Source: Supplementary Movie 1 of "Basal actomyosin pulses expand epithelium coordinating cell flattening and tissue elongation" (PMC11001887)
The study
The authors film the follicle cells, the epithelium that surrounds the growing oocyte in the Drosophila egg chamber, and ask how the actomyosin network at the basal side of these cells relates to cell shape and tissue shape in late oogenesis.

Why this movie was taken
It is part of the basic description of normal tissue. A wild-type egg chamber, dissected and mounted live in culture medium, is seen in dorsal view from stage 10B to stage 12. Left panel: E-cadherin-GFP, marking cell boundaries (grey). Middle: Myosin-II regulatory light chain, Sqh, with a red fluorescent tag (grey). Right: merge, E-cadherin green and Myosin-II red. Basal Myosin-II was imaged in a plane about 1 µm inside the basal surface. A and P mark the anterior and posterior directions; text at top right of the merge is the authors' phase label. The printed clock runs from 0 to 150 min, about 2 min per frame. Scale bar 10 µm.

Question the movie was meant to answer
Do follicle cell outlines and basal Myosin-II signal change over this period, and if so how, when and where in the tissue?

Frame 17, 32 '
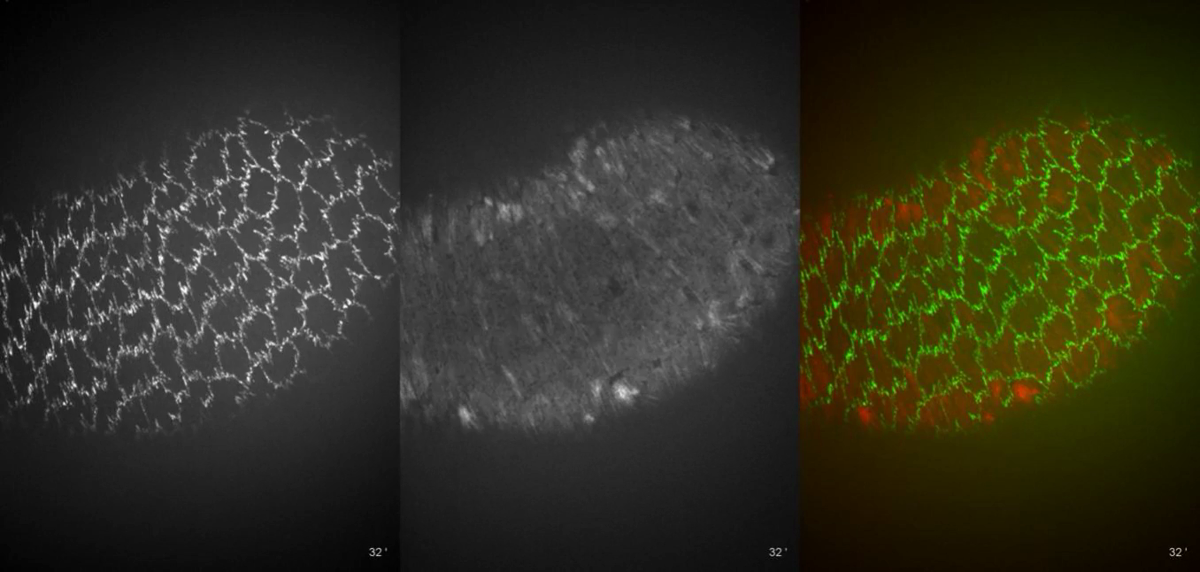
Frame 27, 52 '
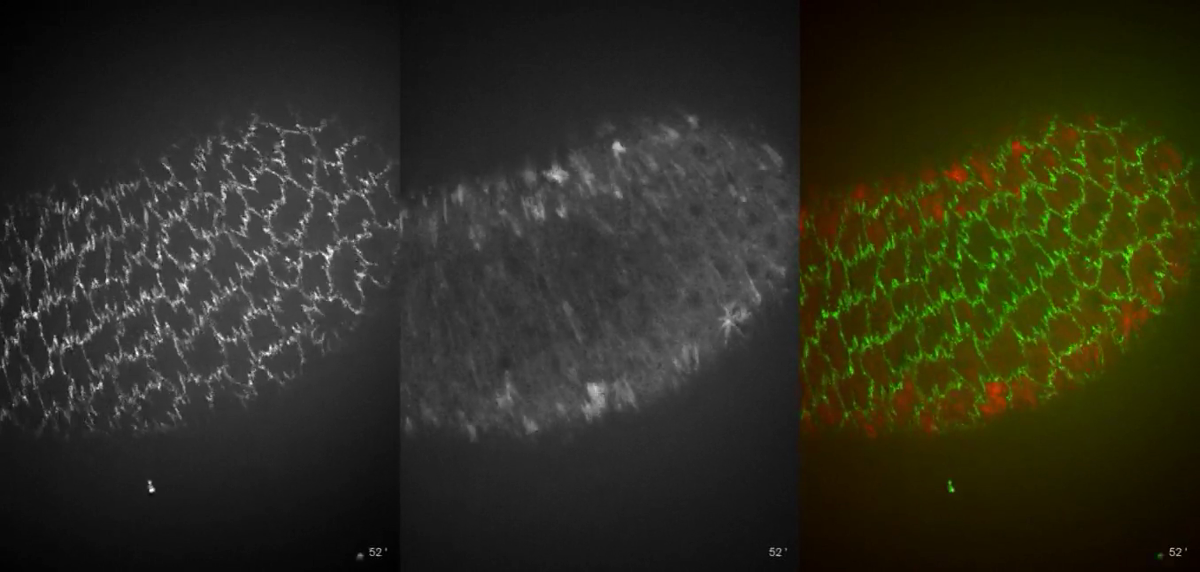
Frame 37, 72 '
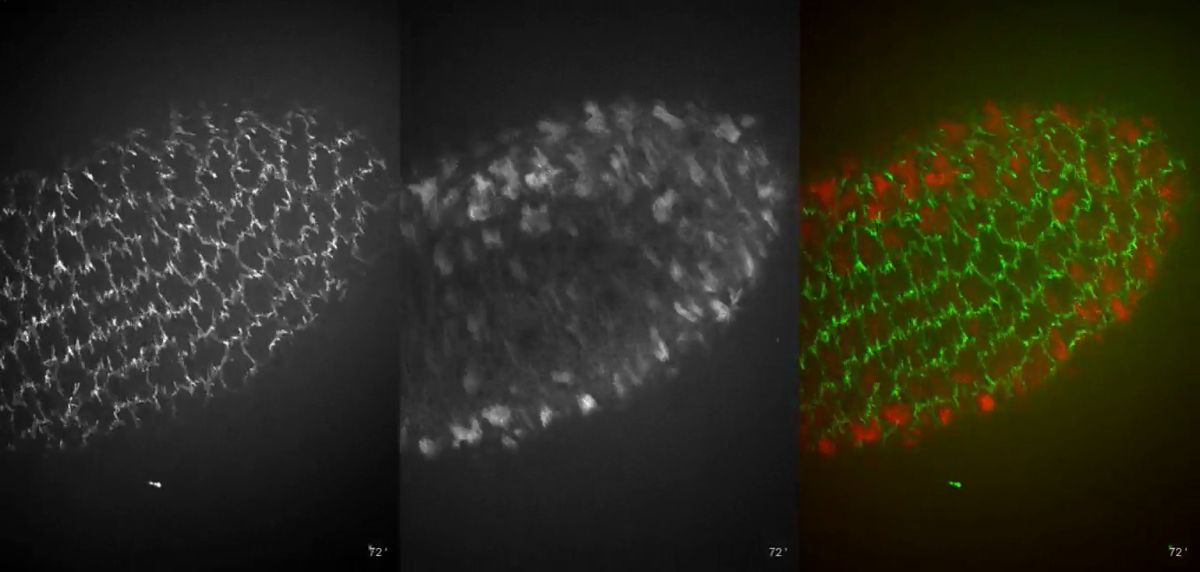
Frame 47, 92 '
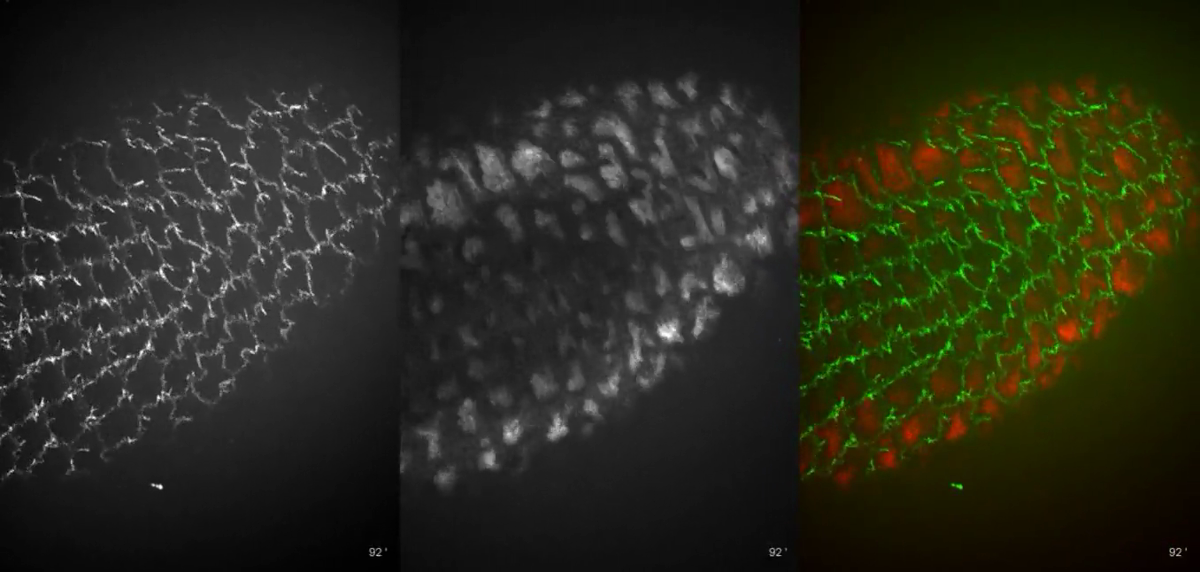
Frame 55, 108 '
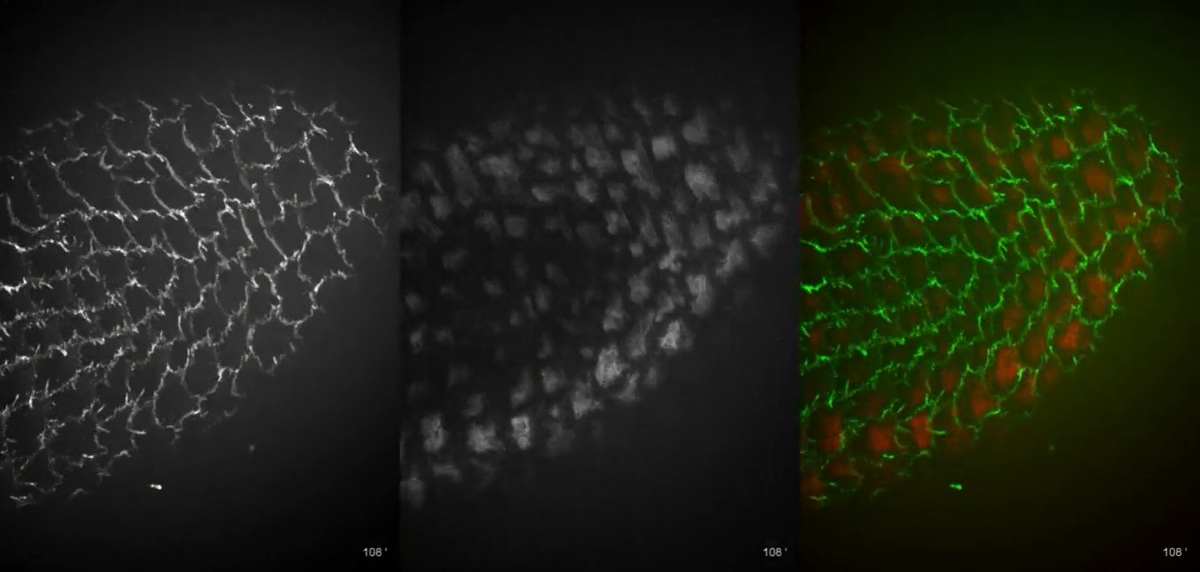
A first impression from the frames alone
Scattered pulsing switches almost simultaneously on both flanks to clustered Myosin-II, as the visible tissue starts to widen. Frames: at 54 min only scattered cells are lit. By 60 min a nearly continuous file of cells is lit along both flanks, and the posterior end follows. The visible tissue starts to widen from about 56 min, well before the authors' 'Increasing' label at 78 min. Inference: near-simultaneous onset on two distant flanks fits a shared cue, such as oocyte filling, stretch or a timed signal, better than relay from one founder cell. The rim is viewed obliquely, so a change in depth could make onset look more abrupt.

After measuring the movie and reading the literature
Myosin brightens on both egg flanks; chamber rolls
In the one fly egg chamber measured, bright myosin patches become somewhat commoner on both visible sides within about 4 minutes, but separate regions start over 40 minutes or more, and the apparent widening at that moment looks more like the chamber turning than growing.

The observation holds only in part, in one chamber. The switch is not sharp once tissue is tracked, and the tests that could show its cause (3D roll correction, germline volume, replicate chambers) cannot be run from these files.

Around 54-60 min, follicle cells along the visible rim go from patchy to widespread basal Myosin-II clusters. At the outline, the share of rim sectors with clusters rises from about 0.3 to 0.69 between 54 and 58 min, and the largest rise lies within frames 28-31 at 5 of 5 threshold settings. Display scaling is stable there, and a slight E-cadherin blur in frame 28 is not matched in Myosin-II.

When the same tissue patches are followed by their E-cadherin pattern, bright area on the two outer flanks rises only from about 15% to 23-24%. Of 126 rim patches, 91 show a sustained onset, spread from 36 to over 76 min, and only 15 of 91 fall at 52-59 min, no more than an even spread gives. Outer flank patches have a median of 46 min and tip patches 64 min, but the band inside the bottom flank has 68, and that inside the top flank does not brighten. The top mid-flank was already patchy from 40 min.

The widening is mostly not net growth at this time. The anterior outline widens from 60 min, but the posterior narrows, and visible area is unchanged from 54 to 72 min. Projected area rises 26% on the top flank and falls 10% on the bottom, and top-rim landmarks end about 10 um further from the edge. I infer that the chamber rolls or tilts. This was not tested in 3D. Roll alone should not brighten both flanks, but it exaggerates the event when judged at the outline. A shared cue such as oocyte filling is not supported here, nor disproved.

The source paper already states that Myosin-II falls and recovers, that posterior cells enter the increasing phase simultaneously, and that dorsal flanks, not the centre, take part. It blocked dumping too: spreading is lost, and ruffling starts everywhere at once. What it does not report, in what I read, is Myosin-II onset along the two flanks.

Repeats are absent: 0 of 5 movies, by eye. Movies 3 and 7 gain clusters region by region, Movie 4 starts with bright flanks, Movie 2 shows small fields, and Rac1DN shows few clusters.

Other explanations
1) A shared cue (dumping, stretch or clock), about 15%. For: both outer flanks step up within about 4 min. Against: only 15 of 91 tracked onsets at 52-59 min, the tip median lags by 18 min, and no net visible growth until 74 min; germline volume is not imaged. In dumping-blocked chambers the paper finds that ruffling starts everywhere at once and spreading is lost; that is ruffling, not Myosin-II recovery, so it does not decide this.
2) Pure focus or roll artefact, about 10%. For: roll, oblique rim, jittering mask, one blurred E-cadherin frame. Against: both flanks brighten despite opposite area changes, and tip patches at a near-constant 13-17 px from the outline in frames 28-40 brighten about threefold.
3) Neighbour-to-neighbour relay, about 5%. Not excluded by onset clustering, which cannot resolve cells. Two flanks ahead of the tip between them speaks against one origin in view; an unseen ventral origin is possible.
4) Display rescaling: rejected for frames 12-30.

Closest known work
PMC11001887 (opened; source, nearest): same tissue, stage, Myosin-II recovery, simultaneous entry into increasing, dorsal flanks not centre, and a dumping block. Left over: only the order and size of the Myosin-II rise along the two visible flanks, in one chamber. PMC7703951 (opened, passages): germline pressure gradient drives an anterior-to-posterior flattening wave; an organ-scale cue, but the stretched cells over nurse cells at stage 9, and no basal Myosin-II onset. PMC5865161 (abstract only): basal Myosin-II oscillation relies on a ROCK/phosphatase oscillator, not cortical tension. PMC5399299, PMC4759631 (abstracts only): adhesion and phosphatase control of basal oscillation. PMC7174421 (abstract only): D-V supracellular actin network, a possible long-range link. None of these abstracts mentions a late two-flank switch.

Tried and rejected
Outline width as tissue growth: rejected, since anterior widening is offset by posterior narrowing and opposed projected-area changes. A first whole-field affine track included edge-stuck windows, so was replaced (then 34). Display rescaling and blur as the cause of the step: rejected. Neighbour similarity as a relay test: uninformative at cell-size spacing. A first material-tracking run returned no output and was redone faster.

